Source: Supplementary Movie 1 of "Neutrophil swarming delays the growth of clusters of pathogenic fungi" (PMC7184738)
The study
The authors print spots about 100 µm wide on glass, attach clusters of live fungi to them, add human neutrophils isolated from blood, and follow both by time-lapse microscopy to study how neutrophils act together against targets larger than a single cell.

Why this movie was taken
It is part of the basic description of the assay, with no inhibitor or cytokine named. It has two parts in sequence. Part one is transmitted light: left, human neutrophils plus a C. albicans cluster; right, a C. albicans cluster alone. Part two is fluorescence during the neutrophil assay: left, Hoechst (cyan), with which neutrophils were stained to show their nuclear DNA; right, Sytox green (green), a DNA dye in the medium used to visualise DNA outside intact cells. Imaging was with a 10x objective. A red clock is printed, apparently in hours:minutes, from 00:00 in the first frame to 11:30 in the last; it probably restarts for part two. No scale bar is seen in the supplied frames.

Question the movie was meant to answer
How do the neutrophils and the fungal cluster each change over time, with and without neutrophils, and does the distribution of the two DNA stains change?

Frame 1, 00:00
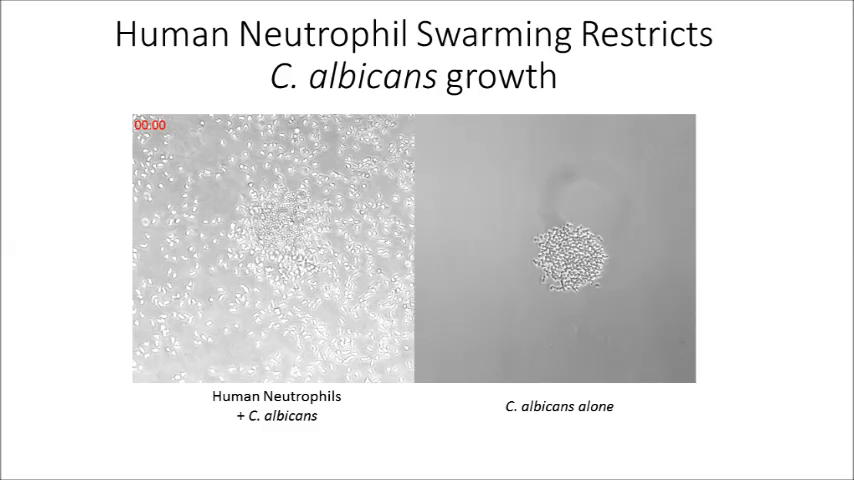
The system pits human neutrophils against a target too big for any one of them to swallow: a living patch of *Candida albicans* fixed to a spot about 100 µm wide. *Candida* grows as budding yeast but, in warm, serum-like conditions, switches to hyphae, filaments that extend from their tips and can outgrow or pierce a phagocyte. Neutrophils are known to recognise fungal wall sugars and bound complement through receptors such as Dectin-1 and CR3. The first responders then release attractants, notably the lipid LTB4, that recruit more cells in a self-amplifying swarm. The paired fields test what that collective does to fungal growth, with the fungus alone showing its unchecked potential.

At the start, the fungus alone is a compact island of small, rounded yeast, with a few short protrusions or chains at its edge, perhaps buds or early germ tubes, and no long hyphae. In the other field, neutrophils are spread across the surface, some of them elongated as crawling cells are, and they are already denser over and around the fungal patch. That crowding may be early recruitment before the clock began, or uneven settling; one frame cannot separate them. Unlabelled transmitted light also cannot show which fungi are engulfed or dead.

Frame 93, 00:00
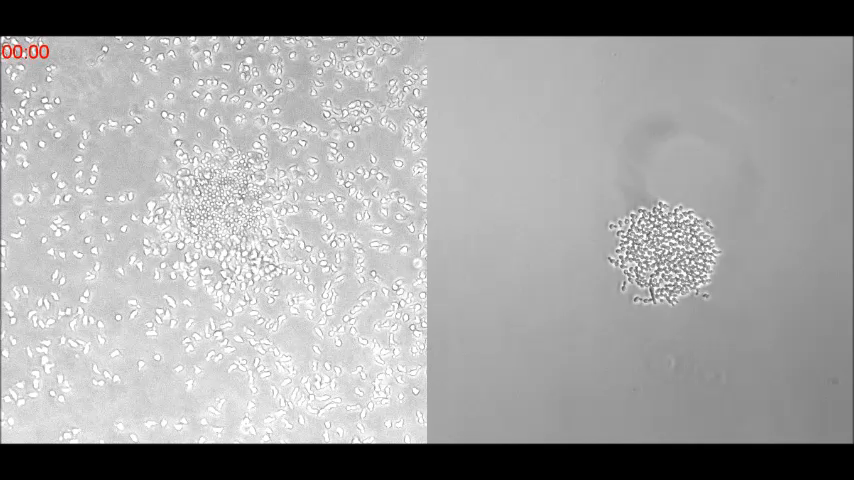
No biological time has passed: the clock still reads 00:00, and the apparent change is only a larger view of the same cells, so neither swarming nor fungal growth can be inferred from it.

The closer view does sharpen the starting state. In the neutrophil field, small round yeast are still individually visible in the middle of the patch, while larger neutrophils crowd its margin, most heavily on one side. The fungus therefore does not yet look sealed under a multilayered swarm. Many neutrophils farther out are elongated or irregular rather than round, which suggests they have adhered and polarised, probably by actin-driven protrusion at the front, but a still image cannot show whether they are heading for the yeast. In the fungus-only field, many cells sit in pairs or short chains, consistent with budding, and one rod-like cell at the edge may be an early germ tube.

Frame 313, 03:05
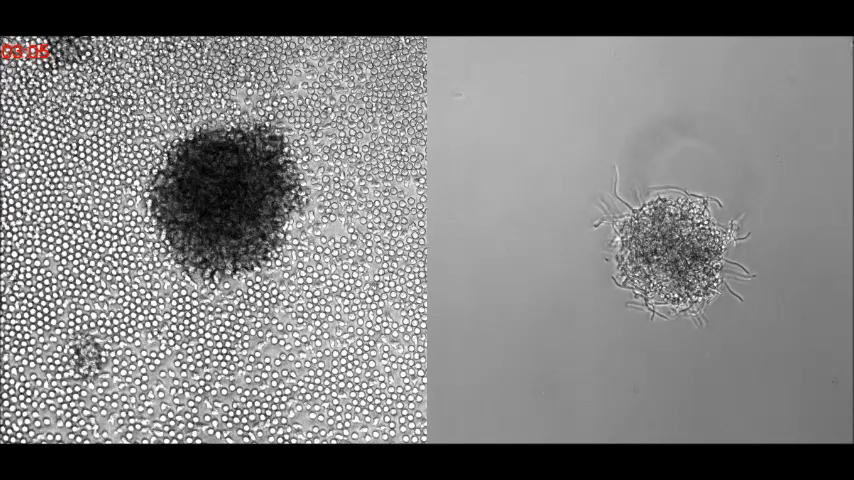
The neutrophils swarm and bury the *Candida* patch, mostly within the first hour: they cover the yeast within about 15 minutes and build a broad mound by 01:00. The mound's footprint grows by roughly another quarter until about 02:00, as short streams and small neighbouring clusters appear to merge into it, then stops growing while it becomes smoother-edged and denser, its darkness reflecting stacked cells that scatter light. This fits recruitment relayed by LTB4, which is known to orchestrate human neutrophil swarms on fungi (PMC9576560), followed by compaction, though no signal is measured here. Other small clusters away from the patch, perhaps around stray yeast, shrink or disperse.

Neutrophils outside the swarm become more numerous, probably by settling from suspension since they do not divide. Between about 01:00 and 02:30 they progressively lose their elongated shapes and pack as round cells, so polarised migration has probably subsided. Fading attractant, receptor desensitisation (shown in mouse swarms) or crowding could explain this.

Alone, *Candida* shows clear germ tubes by about 01:30 and radiating hyphae by 03:05. No comparable hyphae emerge from the swarm, suggesting containment, but its opacity hides whether the fungi inside are dead or growing.

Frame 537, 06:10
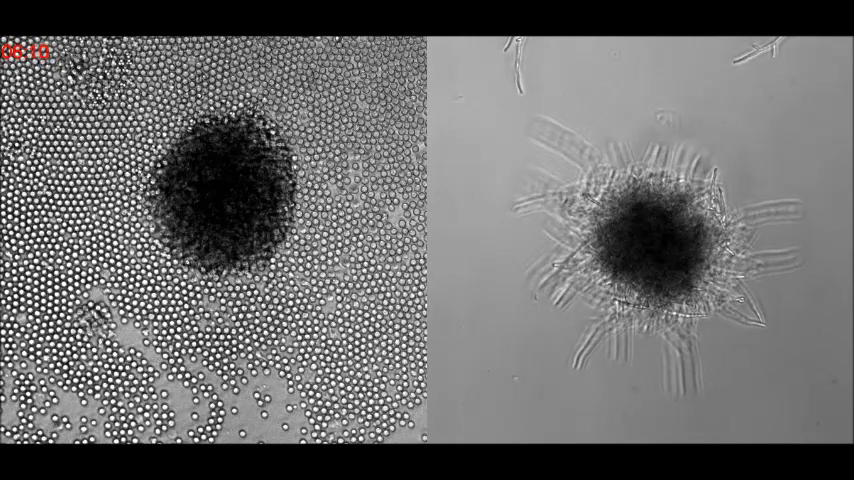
*Candida* without neutrophils keeps making hyphae: filaments lengthen steadily, extending the colony's reach about 1.7-fold, and many more emerge around its rim. Tip growth, driven by polarised secretion of membrane and wall material, is the known mechanism. Many filaments blur as they lengthen, so they probably rise off the glass, while the core darkens progressively as overlapping growth thickens it. Separate hyphae also enter from outside the field from about 03:25. From about 05:00 the core starts to creep sideways while those neighbouring hyphae stay put, through lopsided growth or because rising hyphae begin to loosen the patch.

The swarm, by contrast, keeps nearly the same footprint and shows no hyphae crossing its edge, so visible containment now holds to 06:10. It also keeps darkening, partly because the whole field dims. The fungus-only core shows that fungal growth alone can darken a patch, so hidden growth could contribute as well as stacked neutrophils.

Surrounding neutrophils stay round and closely packed, with no new recruitment wave. Gaps open in their layer from about 04:00, probably because weakly attached cells shift or clump; death cannot be judged without the DNA dyes.

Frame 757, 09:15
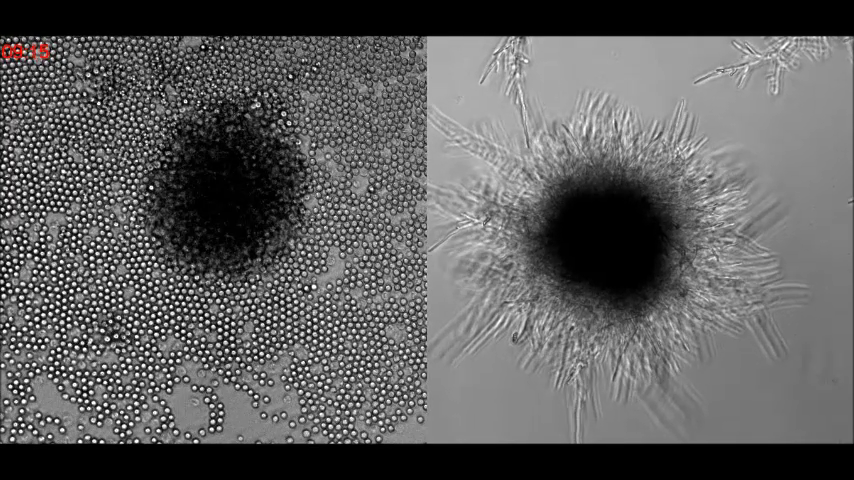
*Candida* alone shifts from sending out scattered filaments to building a dense mycelium: new hyphae fill the spaces between the early ones until a nearly continuous fringe surrounds the core, which is opaque in the middle by about 07:00 and widens steadily afterwards. The colony's area about doubles while its leading tips gain proportionally less ground. Lateral branching probably drives this, because each branch adds a growing tip; side branches are clear on the separate filaments entering from outside the field. Until about 08:00 the colony also slides sideways by roughly 25 to 35 µm (taking its starting width as 100 µm), its trailing edge retreating while neighbouring hyphae stay fixed. The patch has probably come partly loose from the glass, perhaps levered up by its own hyphae.

The swarm still shows no hyphae crossing its edge at 09:15, but it is no longer quite stable. From about 07:00 its footprint spreads, by nearly a fifth in all, and its margin loosens, most clearly on one side where single round cells stand out. Along that side, toward a neighbouring cluster, bright bodies smaller than neutrophils multiply until about 07:00; they could be fragments of dying neutrophils or budding yeast. Neutrophils could be losing adhesion or dying, or hidden fungal growth could be pushing them outward; transmitted light cannot separate these. Small gaps also multiply in the surrounding layer, where the neutrophils remain round, so nothing suggests a second recruitment wave.

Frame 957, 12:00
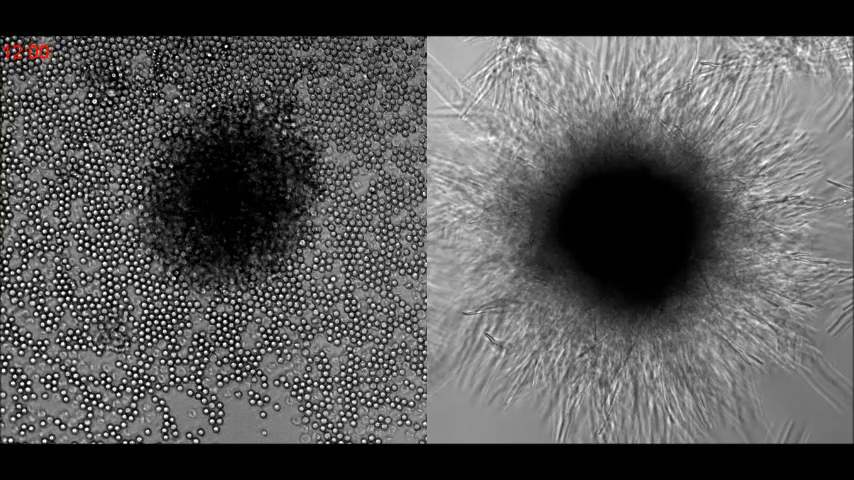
Without neutrophils, *Candida* keeps advancing its whole front as well as thickening: the hyphal fringe reaches the field's borders on most sides by 12:00 and meets filaments from neighbouring growth, while the opaque core widens steadily, by about 60% in area. More branches mean more growing tips, and nothing visible suggests that nutrients or crowding limit them yet.

The swarm continues to loosen gradually. Its footprint widens by roughly another 15% and its rim becomes granular, with individual cells standing out, yet no hyphae visibly cross it. Its fully dark centre does not thin: it stays about the same size or widens slightly, far less than the unchecked fungal core. That difference fits continued restriction, but a persistently opaque centre cannot exclude slow fungal growth or prove killing. Neutrophils at the rim are probably detaching, dying or spreading apart, or being pushed outward. The surrounding layer also breaks from near-regular packing into chains and clumps separated by gaps. Ageing neutrophils commonly become apoptotic in culture, so declining adhesion or viability is plausible, but transmitted light cannot confirm either.

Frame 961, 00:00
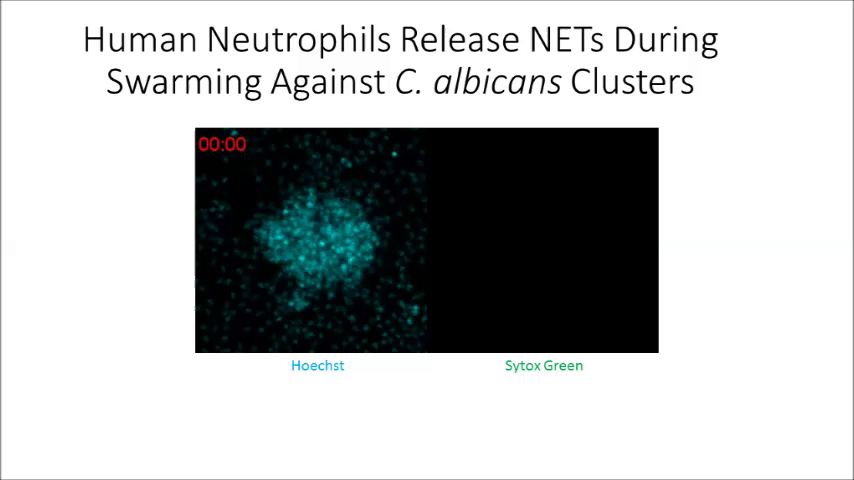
The neutrophils here have already gathered into a swarm while their DNA remains enclosed. The clock has restarted, so this is an earlier stage in a separate recording, not a reversal of the late loosening. Hoechst marks nuclei crowded across a broad, lobed cluster presumably covering the *Candida* patch, with sparser nuclei around it and small groups nearby. This supports the reading that the mound in transmitted light was largely stacked neutrophils. Recruitment probably began before imaging, since yeast were still visible mid-patch at the earlier 00:00.

Sytox enters only cells with broken membranes, or binds DNA outside them, and it shows no visible signal. Neutrophils can therefore assemble densely without detectable lysis or DNA release, though display scaling could hide weak signal. The slide title announces NETs, webs of expelled chromatin, but none is visible yet. Later Sytox could mean NETs or ordinary lysis, whereas early apoptotic cells would still exclude it.

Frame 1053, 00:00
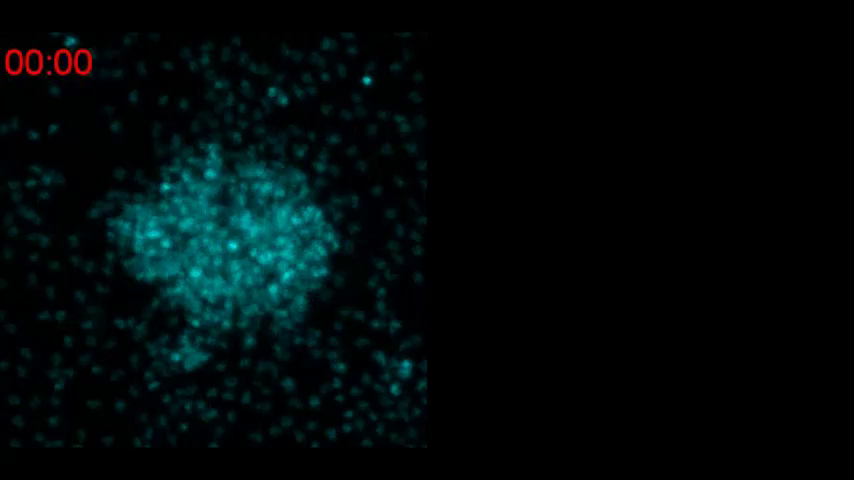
No biological time has passed: the clock still reads 00:00 and the same neutrophils are simply enlarged, so neither movement nor DNA release can be inferred.

The closer view does refine the starting state. Within the swarm, many Hoechst-stained nuclei still appear as separate compact spots over a diffuse glow, as expected if neutrophils are stacked in several layers and some lie out of focus. A few spots are brighter, which could mean overlapping nuclei, uneven dye uptake or condensed chromatin; Hoechst cannot separate these at 10x. Nuclei are sparse along parts of the swarm's margin, perhaps because nearby neutrophils have already joined it, though uneven settling would look similar. Sytox still shows no visible signal, so this remains the baseline: a dense swarm with no detectable membrane rupture or extracellular DNA, against which any later Sytox rise can be timed.

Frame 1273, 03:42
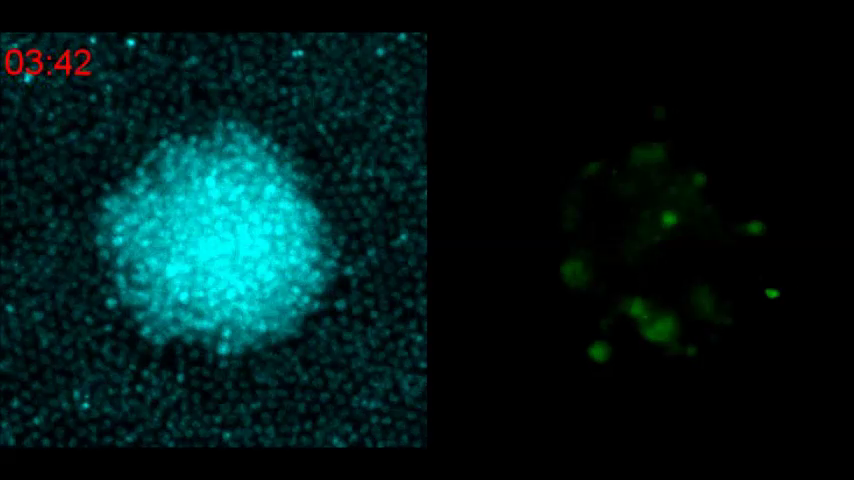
The neutrophils first finish building the swarm, and only later does DNA become exposed within it. Hoechst rises steeply by 00:36 and the lobed cluster becomes compact by about 01:48, so the opening view was a partly assembled swarm, not a completed one. Neutrophils still arriving and stacking best explain this, with settling also filling the surrounding layer; continued Hoechst uptake could add brightness.

Sytox first appears as one faint site near the swarm's margin at about 01:30. A compact bright spot follows beside the swarm at 02:06, a few more faint sites join by 02:24, and many are positive by 03:42, mostly toward the margin. Nearly all lie in or beside the swarm, while the similarly aged neutrophils around it stay Sytox-negative. Membrane rupture or DNA release is therefore local, probably triggered by contact with fungi or by swarm signals. Several patches are wider than one nucleus, as expected for decondensed NET chromatin, and the delay fits too: later work with this assay places NET release at around 4 h (PMC11705959). Clustered lysed neutrophils, damage by hyphae, or dead *Candida* taking up dye remain possible. Most swarm nuclei show no matching Sytox, so most neutrophils probably remain intact.

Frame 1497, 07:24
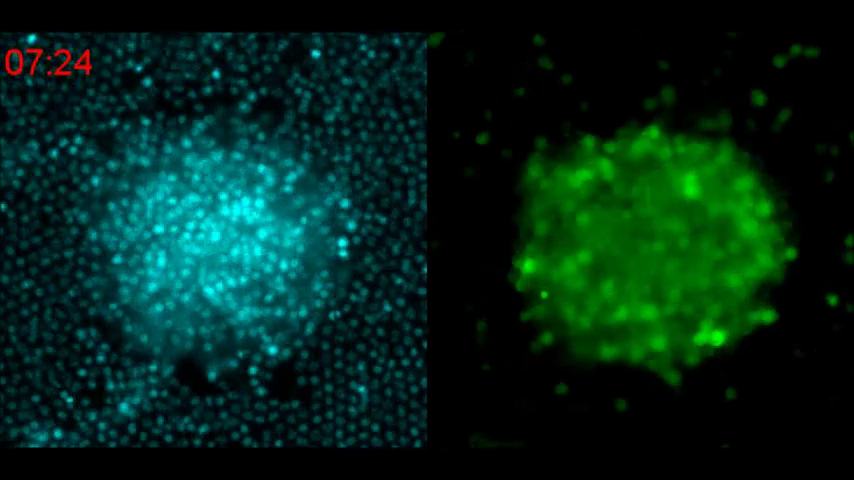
The swarm passes from scattered DNA exposure to DNA exposure throughout. Sytox-positive sites multiply around its rim by 04:54, leaving a dark centre that fills progressively until nearly the whole cluster stains at 07:24. Rim-first labelling complicates simple triggering by fungal contact: outer neutrophils may rupture first, or tight packing may delay dye reaching the core.

Hoechst falls within the swarm over the same hours, while surrounding nuclei do not dim comparably, so bleaching alone is unlikely. Chromatin decondensing or spreading, Sytox competing with or quenching Hoechst, and cell loss could all contribute. The continuous Sytox haze fits NETs, which could help trap fungi too large to engulf, but out-of-focus lysed nuclei would look similar and no strands are resolved. Many compact nuclei persist, so NET release is not universal.

From about 06:12, scattered neutrophils outside also become Sytox-positive, probably from ageing or spreading signals, so rupture is no longer strictly local. Gaps open beside the swarm as it widens slightly, suggesting local detachment or late joining.

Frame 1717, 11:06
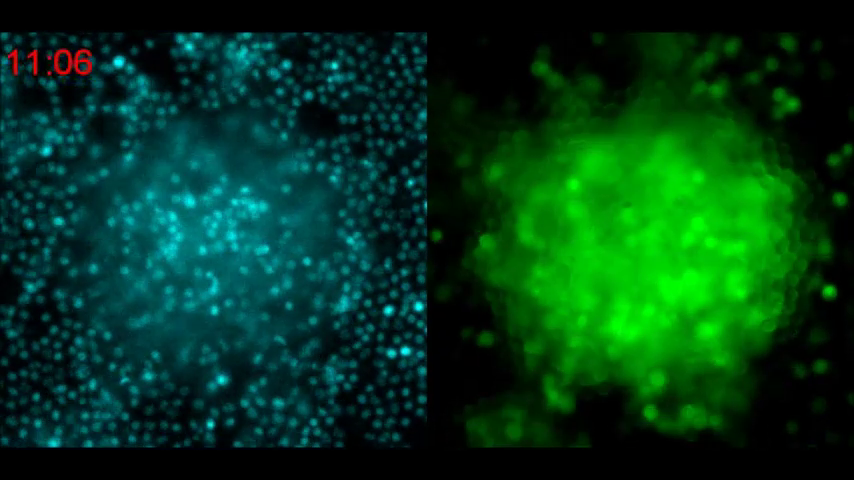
The swarm moves from widespread DNA exposure to advanced breakdown. Sytox climbs throughout, fastest between about 07:45 and 10:40, and from about 07:48 the interior outshines the rim, reversing the rim-first pattern; core neutrophils probably ruptured late, or dye reached them slowly. Over the same hours most compact Hoechst-stained nuclei in the swarm fade into a broad haze, leaving a central remnant. Decondensed chromatin from NETs or lysed neutrophils would explain both trends, with Sytox displacing or quenching Hoechst contributing. Surrounding nuclei do not fade, further weakening bleaching.

The Sytox area also keeps spreading outward, with lobes extending into nearby neutrophils by 09:54, though out-of-focus glow exaggerates its extent. Rupture may be spreading to neighbours, or the swarm may be loosening, perhaps pushed by hidden hyphae. Farther out, about a quarter of neutrophils now carry some Sytox signal, up from a few per cent at 07:24, so rupture is becoming more common there too. The surrounding layer breaks into clumps and gaps, as in the transmitted-light recording, yet most of its neutrophils remain Sytox-negative. Detachment or shifting of intact cells therefore probably explains those gaps better than widespread lysis. Fungal killing remains unmeasured.

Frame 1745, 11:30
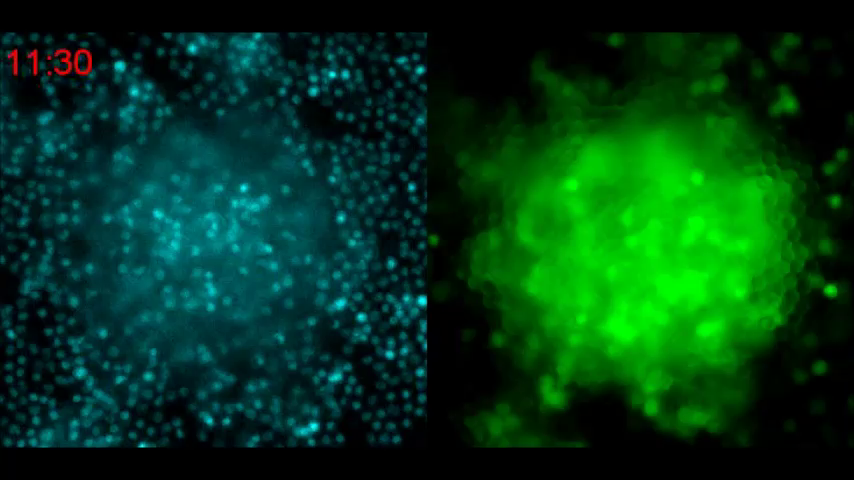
The swarm's breakdown continues slowly, with no new phase. Between 11:06 and 11:30, the core's compact Hoechst-stained nuclei grow fainter and less distinct within the haze, while Sytox spreads a little further into a continuous sheet, including the lobes at the swarm's edge. Continued chromatin loosening from late-rupturing neutrophils probably contributes. However, surrounding nuclei also soften and dim by more than half as much, so focus drift could explain much of this short-term Hoechst loss.

Neutrophils outside keep shifting into clumps, widening some gaps, and about a third now carry some Sytox signal, yet most remain negative. Along one swarm margin, a honeycomb texture in the Sytox glow matches the packing of cells with compact nuclei, probably intact neutrophils bending light from the DNA-rich interior. The Sytox-bright area therefore overstates how many rim cells have ruptured.

The recording ends with DNA exposure still concentrated in the swarm: early assembly, then hours of delayed rupture or NET release. The dyes cannot separate NETs from lysis, or show whether *Candida* is dead.

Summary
Human neutrophils collectively enclose a *Candida* patch too large for one cell to swallow, then lose membrane integrity or release DNA largely within that swarm. In transmitted light, neutrophils crowd the yeast at 00:00, cover it within about 15 minutes, form a mound by 01:00 and widen it until about 02:00, probably through relayed attractants such as LTB4, which were not measured. Surrounding neutrophils become round between about 01:00 and 02:30. Without neutrophils, *Candida* forms germ tubes by about 01:30, radiating hyphae by 03:05 and a spreading mycelium by 12:00; its core also slides sideways, mainly between 05:00 and 08:00, probably partly loosened from the glass. No hyphae visibly cross the swarm's edge, although the swarm spreads and loosens from about 07:00.

In the separate fluorescence recording, Hoechst-stained nuclei accumulate and the swarm becomes compact by about 01:48. Sytox starts as a few isolated sites from about 01:30, is scattered by 03:42, strongest at the rim by 04:54 and throughout by 07:24. By 11:30, Sytox is intense and spreading, while compact swarm nuclei have largely given way to Hoechst haze. Most surrounding neutrophils remain Sytox-negative, though about a third then carry some signal.

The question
The movie answers the question partly. It clearly shows different outcomes: *Candida* alone builds a mycelium, whereas with neutrophils no comparable outgrowth is visible (00:00 and 06:10, then through 12:00). Escape would probably have been seen, because hyphae do emerge around a swarm in the companion movie's apocynin-treated field. This supports restriction in the one field shown per condition, but the opaque swarm hides fungal growth and death.

The DNA stains clearly redistribute. Hoechst first rises with assembly (00:00 to 03:42), then fades into haze, while Sytox goes from undetectable to scattered to swarm-wide (00:00, 03:42, 11:30). DNA therefore becomes accessible in the swarm. Later work with this assay reports NETs from around 4 h and cites citrullinated histone H3 staining in support (PMC11705959), which fits the timing here. This movie alone cannot separate NETs, as titled, from lysis or partly dead *Candida*, or show whether the DNA restrains the fungus.

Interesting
First, Sytox labels the rim before the core, hours after assembly, and the core overtakes the rim only at about 07:48. Outer neutrophils may rupture first, or packing may delay dye entry. I am confident of the order, not the cause. Confocal imaging with a size-matched inert dye could test penetration, while histone H3 and elastase staining would probe NETs. Enzyme inhibition alone would not settle it, since *Candida* can trigger NETs without PAD4 in mice (PMC6046457) or without NADPH oxidase (PMC6834254).

Second, neutrophils outside round up as the swarm finishes growing, and most stay Sytox-negative to the end. Recruitment may be actively limited, or crowding, settling or ageing may suppress crawling. Confidence is high for rounding, low for a stop signal. Adding fresh labelled neutrophils late, with LTB4-receptor or GRK2 inhibition and fungus-free controls, could separate these.

Third, the swarm spreads and loosens late without visible hyphal escape, while its opaque centre stays the same size or widens slightly. Neutrophil death, lost adhesion or hidden hyphae could cause this; confidence in loosening is moderate. Fluorescent *Candida* with a viability reporter, imaged in three dimensions and followed by regrowth assays, would distinguish killing from temporary containment.

